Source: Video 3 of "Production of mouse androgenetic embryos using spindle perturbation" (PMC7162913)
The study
The authors fertilise or artificially activate mouse oocytes arrested at metaphase of the second meiosis, with or without a low dose of the microtubule-destabilising drug nocodazole, and examine the chromosomes, the spindle and the proteins involved in cell division.

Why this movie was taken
It is the untreated control, for comparison with oocytes activated in nocodazole. An oocyte injected with mRNAs expresses Histone H2B-mRFP1 (magenta, chromosomes) and EGFP-PRC1 (green, protein regulator of cytokinesis 1, a microtubule-bundling protein). It is in strontium-containing activation medium, which triggers resumption of meiosis without sperm. Imaging is by spinning-disk confocal microscopy with a 60x objective, as z-stacks of 16 planes 1 µm apart; how the stacks were combined for the movie is not stated. Single panel, 17 frames; the printed clock (hr : min) runs from 00:00 to 01:20, about 5 min per frame if evenly spaced. The event that defines time zero is not stated. No scale bar is visible in the first and last frames.

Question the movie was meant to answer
Where is PRC1 in relation to the chromosomes after activation of an untreated oocyte, and does this change over time?

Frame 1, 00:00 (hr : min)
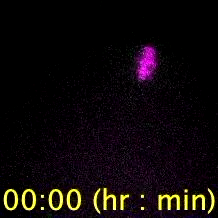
A mouse egg arrested at metaphase II holds its chromosomes on a small spindle beneath the cortex, kept there by high CDK1 activity and by Emi2, which restrains the APC/C. Strontium substitutes for sperm by driving calcium rises; from other work, these lead to Emi2 destruction, APC/C activation, loss of cyclin B and securin, and separation of sister chromatids. One set is normally discarded in the second polar body and the other stays in the egg. PRC1 crosslinks antiparallel microtubules. In other dividing cells, CDK1 phosphorylation limits its midzone activity until anaphase, when PRC1 gathers between the separating chromosomes and helps organise cytokinesis. Metaphase need not be empty, however: endogenous PRC1 has been found at kinetochores and along central spindle microtubules in metaphase II mouse eggs (PMC7253481). This untreated control asks whether and when PRC1 takes the midzone in the egg.

At clock zero the sister chromatids have not visibly parted: H2B marks one compact, elongated mass, consistent with a metaphase II plate seen roughly edge-on. It lies off to one side of the faint cytoplasmic haze, probably near the cortex. PRC1 forms no distinct band; at most a faint trace lies along the plate, too weak at this display brightness to separate confidently from noise in the bright H2B signal. The spindle itself is unlabelled, and time zero is undefined, so the egg may already have received the activating signal.

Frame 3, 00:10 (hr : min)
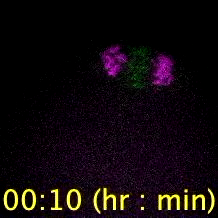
The egg has entered anaphase II and separated its sister chromatids, and PRC1 has gathered between them. The single H2B mass had widened by 00:05 with no visible PRC1 band, consistent with chromatids starting to part. By 00:10 there are two well-separated sets with a PRC1 band midway, spanning roughly their full width and leaving the chromosomes themselves largely free.

This is where antiparallel microtubules from the two half-spindles should overlap. Falling CDK1 activity probably relieves inhibition of PRC1 as separase cuts the remaining cohesin, so PRC1 concentrates at the midzone once the chromatids are moving apart; some may already have been on the metaphase spindle. The rapid change favours relocalisation of existing PRC1, from cytoplasm or spindle, over new synthesis, and makes poor expression a weaker explanation for the earlier lack of a band.

Both sets lie along the egg's edge, so the spindle probably still runs roughly parallel to the cortex. From other work, it must rotate before one set can enter the polar body; no rotation or furrow is evident yet.

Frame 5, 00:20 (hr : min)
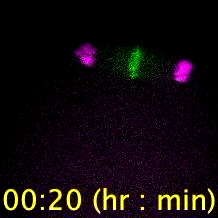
The egg is driving its two chromatid sets further apart while PRC1 condenses into a sharp plate midway between them. The gap roughly doubles in ten minutes, with somewhat more of the movement in the first five. Separation this large suggests spindle elongation (anaphase B), although the unlabelled poles prevent separating it from movement toward the poles. Mouse egg spindles lack centrioles and extensive asters, so sliding of midzone microtubules probably contributes much of the push.

That sliding would shorten the antiparallel overlap, concentrating PRC1 into the narrower, stronger band seen here. In other cells, KIF4A works with PRC1 to limit overlap length. Fainter PRC1 flanking the plate probably marks spindle microtubules outside the main overlap.

Each H2B set has become smaller and brighter, consistent with late-anaphase compaction, though some tilting could contribute. The division axis has barely turned in the imaging plane, so spindle rotation remains unseen, and no furrow is evident.

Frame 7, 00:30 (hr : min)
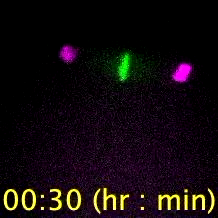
The egg's spindle is nearing full extension while its midzone consolidates. The two H2B sets separate by only about another fifth, mostly in the first five minutes, so elongation is slowing. PRC1 remains midway between them, and its plate becomes slightly narrower and shorter and about half as bright again, while the faint haze on either side holds steady or rises a little. PRC1 is therefore still being added to the overlap rather than merely drawn in from its flanks. Antiparallel microtubules are probably being gathered into tighter bundles, and PRC1 on the remaining overlap may help brake further sliding.

The plate now sits slightly inward of the line joining the chromosomes. In other work on mouse eggs, a one-sided cortical furrow forms over the midzone while the spindle is still parallel to the cortex (PMC3179692). This shift could be an early sign of that, but the membrane is unlabelled and simple bundling could move the plate too.

The division axis has not turned in the imaging plane and still lies nearly parallel to the egg's edge. One H2B set is smaller and dimmer than its sister, perhaps because it is tilting or moving in depth, so out-of-plane rotation remains possible.

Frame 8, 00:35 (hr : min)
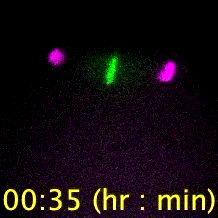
The egg has stopped elongating its spindle and is probably beginning to rotate it. The two H2B sets are about 3% closer than at 00:30, so anaphase sliding has probably ended. Free H2B faintly fills the cytoplasm and so outlines the egg. Against that outline one chromatid set, the rounder one, now projects beyond the edge while its sister sits just inside it. The spindle axis is about 14° from parallel to the local cortex, compared with about 7° at 00:30, although it has barely turned in the imaging plane. The spindle has shifted sideways around the egg, by sliding under the cortex or by the egg rolling, and that hides the tilt in a fixed view.

PRC1 keeps its plate midway between the sets, about as long and thick as before, as expected if crosslinked antiparallel bundles now resist further sliding. Faint PRC1 still flanks it, probably on microtubules outside the main overlap. The plate lies slightly further inward of the line joining the chromosomes and leans a little, which fits pressure from the overlying cortex but remains weak evidence. The dimmer H2B set has brightened again, which weakens the earlier suggestion of progressive out-of-plane rotation.

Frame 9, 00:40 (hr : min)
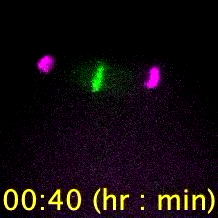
The egg continues to tip its late-anaphase spindle away from the cortex at nearly full length. The axis still has not turned in the imaging plane, but against the egg's outline it is now about 19° from parallel, because the rounder H2B set stands clear of the cytoplasmic edge while its sister lies just beneath it. That is the sense of rotation needed to place one set in a polar body. The two sets are 3–4% closer than at 00:35, a second small decrease in a row. This confirms that elongation has ended; slight shortening, or a tilt of roughly 15° in depth, could produce the decrease.

PRC1 remains midway and its plate keeps its length. The cortex-facing part looks slightly fainter and more feathered than the inner end, a difference small enough to be focus or noise. The plate lies further inward of the chromosome line, by about 8% of the spindle's length between sets, which fits the midzone being pressed inward.

Chromosomes and plate shift together along the edge and slightly inward, so the spindle remains mechanically coupled, but simple drift of the whole egg cannot change their depths relative to its edge. One H2B set now appears as a curved bar, still compact, with no sign of nuclear swelling.

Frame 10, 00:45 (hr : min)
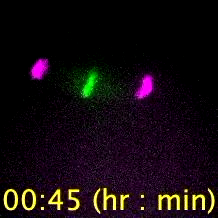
The egg goes on rotating its spindle at constant length while the midzone holds together and begins to skew. The chromosome axis turns only about 2° in the imaging plane, but relative to the egg's edge it is now about 25° from parallel. One H2B set stands outside the cytoplasmic outline and the other lies under a low shoulder of cytoplasm. The outline dips over the PRC1 plate, between that shoulder and the projecting set, which is consistent with a one-sided furrow over the midzone; the membrane itself is unlabelled. In other work, mouse eggs raise a protrusion over each set, with the cortex drawn in between them, before one set is internalised (PMC8448345).

The two sets are no closer than at 00:40, so the previous small decreases have paused. PRC1's plate keeps its length, with no lasting loss toward the cortex. It leans about 7–9° further, more than the chromosome axis turns, and both H2B sets now lean the same way as the plate. Rigid turning of the whole egg would not give this mismatch; uneven force across the spindle might. The plate's inward offset has not grown, and neither chromatin set shows nuclear swelling.

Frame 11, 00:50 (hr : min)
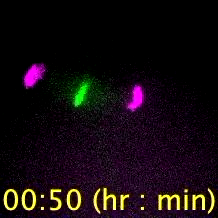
The egg is rotating its spindle out of line with the cortex while keeping the midzone intact. The chromosome axis turns about another 3° in the imaging plane, and relative to the egg's edge it is now about 33° from parallel, compared with 25° at 00:45. The broad, curved H2B set sinks deeper beneath the edge while its sister stays beyond the cytoplasmic outline, probably in a protrusion too thin or too poor in free H2B to show. This identifies the curved set as the one likely to stay and its sister as the one likely to leave; whole-egg drift or turning would not change their depths like this.

PRC1's plate remains about midway, leans with the axis by no more than a few degrees, and stays inward of the line joining the sets. It looks slightly weaker toward the cortex, without clear further loss. The outer H2B set has lengthened as well as brightened, probably as it spreads or turns beneath the overlying cortex, while the curved set is more upright. The cytoplasmic outline still dips over the midzone, as expected for a one-sided furrow, although no membrane marker confirms it. No nuclear swelling is evident, and the sets are about 2% closer.

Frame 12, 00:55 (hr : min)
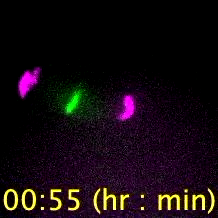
The egg keeps rotating its spindle, which stays crosslinked at the midzone. In a fixed view both H2B sets and the PRC1 plate move inward and along the edge together and the axis turns only about 2°. Against the egg's outline, however, the retained set sinks further and the outer set stays beyond the edge, so the axis is now about 41° from parallel to the cortex, compared with 33° at 00:50. Drift or turning of the whole egg cannot produce that change; at most it carries the spindle sideways and masks the rotation.

PRC1 stays near the middle and off the chromosomes. Its plate leans several degrees further and looks slightly shorter and fainter at the cortex-facing end, too little to separate from earlier fluctuations. The set separation is within about 2% of its value at 00:50.

The outer H2B set lengthens again and now carries a faint, narrow extension at its cortical end, possibly a trailing chromatid or one edge of a curved set. The inner end of the retained set bends further toward the midzone. Neither set has swollen into a nucleus. The cytoplasmic outline remains indented over the midzone, between the outer set and the shoulder above the retained set.

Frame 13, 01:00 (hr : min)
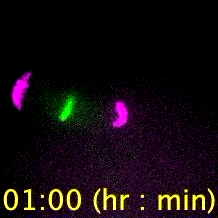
The egg's spindle rotation slows but does not reverse, and PRC1 still bundles the midzone. In a fixed view both H2B sets and the plate shift together and the chromosome axis does not turn measurably. Relative to the egg's outline the axis is about 45° from parallel, only a few degrees more than at 00:55, and this small step is close to the uncertainty. The outer set remains beyond the cytoplasmic edge and the retained set well beneath it, so the position already gained is held. Set separation is essentially unchanged.

PRC1's plate leans slightly less and keeps its length, so its apparent shortening at 00:55 was not progressive. Its inner end stays brighter than its feathered cortical end, and the faint PRC1 on the retained half-spindle is stronger than on the outer half.

The outer H2B set, irregular before, now forms a longer crescent whose cortical end still tapers to a narrow tip. It mirrors its sister, both bowed toward their poles with ends toward the midzone. Trailing peripheral chromatids could produce this, though the outer set may also be spreading beneath the cortex of its protrusion or be seen more edge-on. Neither set has swollen. The outline is still indented over the midzone, without a completed constriction.

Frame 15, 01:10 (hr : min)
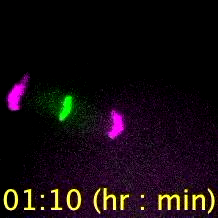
The egg carries its outer chromatid set further into a protrusion while its midzone becomes stronger and more even. The chromosome axis turns about 3° in the imaging plane, mainly after 01:05, and about 12° relative to the egg's edge, reaching about 57° from parallel to the cortex. The retained H2B set sinks deeper while the plate hardly shifts. The outer set and the outer half of the PRC1-marked spindle now project from the egg, with the outline drawn in on both sides. In other work, furrowing becomes two-sided at the shoulders of the protrusion once the spindle has rotated (PMC3179692); the shape here fits the start of that, without a membrane label to confirm it.

PRC1's plate becomes more uniformly bright as its feathered cortical end fills in, partly by 01:05 and fully by 01:10, although a focus change could contribute. Faint PRC1 also strengthens on the outer half-spindle and weakens on the retained half, reversing the earlier bias. The plate swings about 7° toward upright, opposite to the axis, and ends nearly perpendicular to it and close to the line joining the sets, so its skew and inward offset are lost as rotation proceeds.

Set separation changes little. The outer set remains long, with a faint tapering extension at its cortical end, and neither set swells.

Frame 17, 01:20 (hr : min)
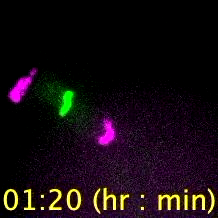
The egg has turned its spindle most of the way to perpendicular, and the outer chromatids now sit at the tip of a nascent polar body. The chromosome axis swings about 11° in the same direction as before, at a fairly even pace, as the retained H2B set moves deeper and its sister outward. Relative to the egg's edge the axis reaches about 68° from parallel. Drift or turning of the whole egg cannot produce that.

PRC1's plate lies where the projecting spindle meets the egg, and the cytoplasmic outline narrows on both sides there, a shape consistent with two-sided furrowing although the membrane is unlabelled. Faint PRC1 is now clearly stronger on the outer half-spindle. The plate barely turns with the axis, so it is no longer perpendicular to it and sits slightly cortexward of the line joining the sets. The midzone is probably held, perhaps by contact with the furrowing cortex, while the half-spindles pivot around it. The sets are about 6% closer, from tilt in depth, spindle bending or slight shortening.

The extension at the outer set's cortical end now ends in a small H2B knob, possibly a trailing chromatid. PRC1 remains a strong, compact midzone plate away from both chromosome sets, an arrangement kept since 00:10. The movie ends without a closed-off polar body or nuclear swelling.

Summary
Strontium activation releases the egg from metaphase II, probably through calcium-driven APC/C activation and falling CDK1 activity, so chromatids separate and PRC1 gathers on antiparallel microtubules between them. At 00:00 the chromatids form one compact mass without a PRC1 band, and at 00:05 the mass has only widened. By 00:10 anaphase II has produced two sets with a PRC1 band between them. The sets move apart rapidly to 00:20, then more slowly to about 00:30, as PRC1 narrows into a plate. This fits midzone sliding that pushes the half-spindles apart while shortening their overlap.

From about 00:30 the egg rotates its spindle. In a fixed view the chromosome axis turns only about 18°, mostly after 00:45. Measured against the egg's edge, outlined by free H2B in the cytoplasm, it goes from nearly parallel to about 68° from parallel by 01:20, gaining about 14° by 00:35 and 45° by 01:00. Sideways travel of the spindle around the egg, by rolling or sliding, hides much of this. One chromatid set sinks into the egg while the other stands beyond its edge. The outline dips over the midzone from about 00:45 and narrows on both sides of the projecting spindle from about 01:05–01:10, consistent with a one-sided and then two-sided furrow, although no membrane is labelled. The sets also come about 16% closer in projection after 00:30. PRC1 ends as a strong, compact plate at the base of a nascent polar body. No closed-off polar body or nuclear swelling is visible.

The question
PRC1 lies between the separating chromosome sets, not on them, and its distribution changes over time. It has no band at 00:00 or 00:05, where at most a faint trace overlaps the chromosomes; it forms a midway band by 00:10, and tightens into a plate by 00:20–00:30. It stays roughly equidistant from both sets to 01:20. Faint flanking PRC1, at first similar on both half-spindles, is stronger on the retained half from about 00:45 to 01:05 and on the outer half from 01:10, when the plate also becomes brighter and more even. The movie answers the location question clearly for this egg, and the timing to about five minutes. It does not show microtubules, endogenous PRC1 or time since strontium exposure. Endogenous PRC1 has been reported on the metaphase II spindle and kinetochores (PMC7253481), so the missing early band does not prove absence. The movie ends before any later location, such as a midbody, can be seen.

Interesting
1. The spindle tilts steadily from about 00:30, and the PRC1 plate does not follow the chromosome axis consistently: it skews by about 00:45, is nearly perpendicular to the axis at 01:10, and lags again by 01:20. It also moves from inward to cortexward of the line between the sets. Furrowing cortex may press on and then hold the midzone while the half-spindles pivot; other work links rotation to furrow ingression (PMC8448345). High confidence in rotation, moderate in the mismatch, low in its cause. Test with membrane and tubulin markers in three dimensions, with and without actomyosin inhibition.

2. The sets draw about 16% closer after 00:30 although PRC1 persists. The tubulin control in this paper shows a similar decrease, about 17%, as its spindle rotates, and the anillin control about 12%, so this may be a regular part of late anaphase. The spindle may shorten or bend, or tilt out of plane; tilt alone would need roughly 33°. Confident in the projected change, unsure of its cause. Measure three-dimensional distances between chromosomes and labelled poles.

3. The outer H2B set more than doubles in length after 00:30, and from 00:55 carries a narrow extension at its cortical end that persists and ends in a knob at 01:20. The anillin control's outer set also stretches before it rounds into a nucleus, so the set may be spreading beneath the polar body cortex; the extension could be a trailing chromatid or a changing view of a curved set. Confident that it persists, unsure what it is. Track kinetochores at higher resolution and count chromatids afterwards.

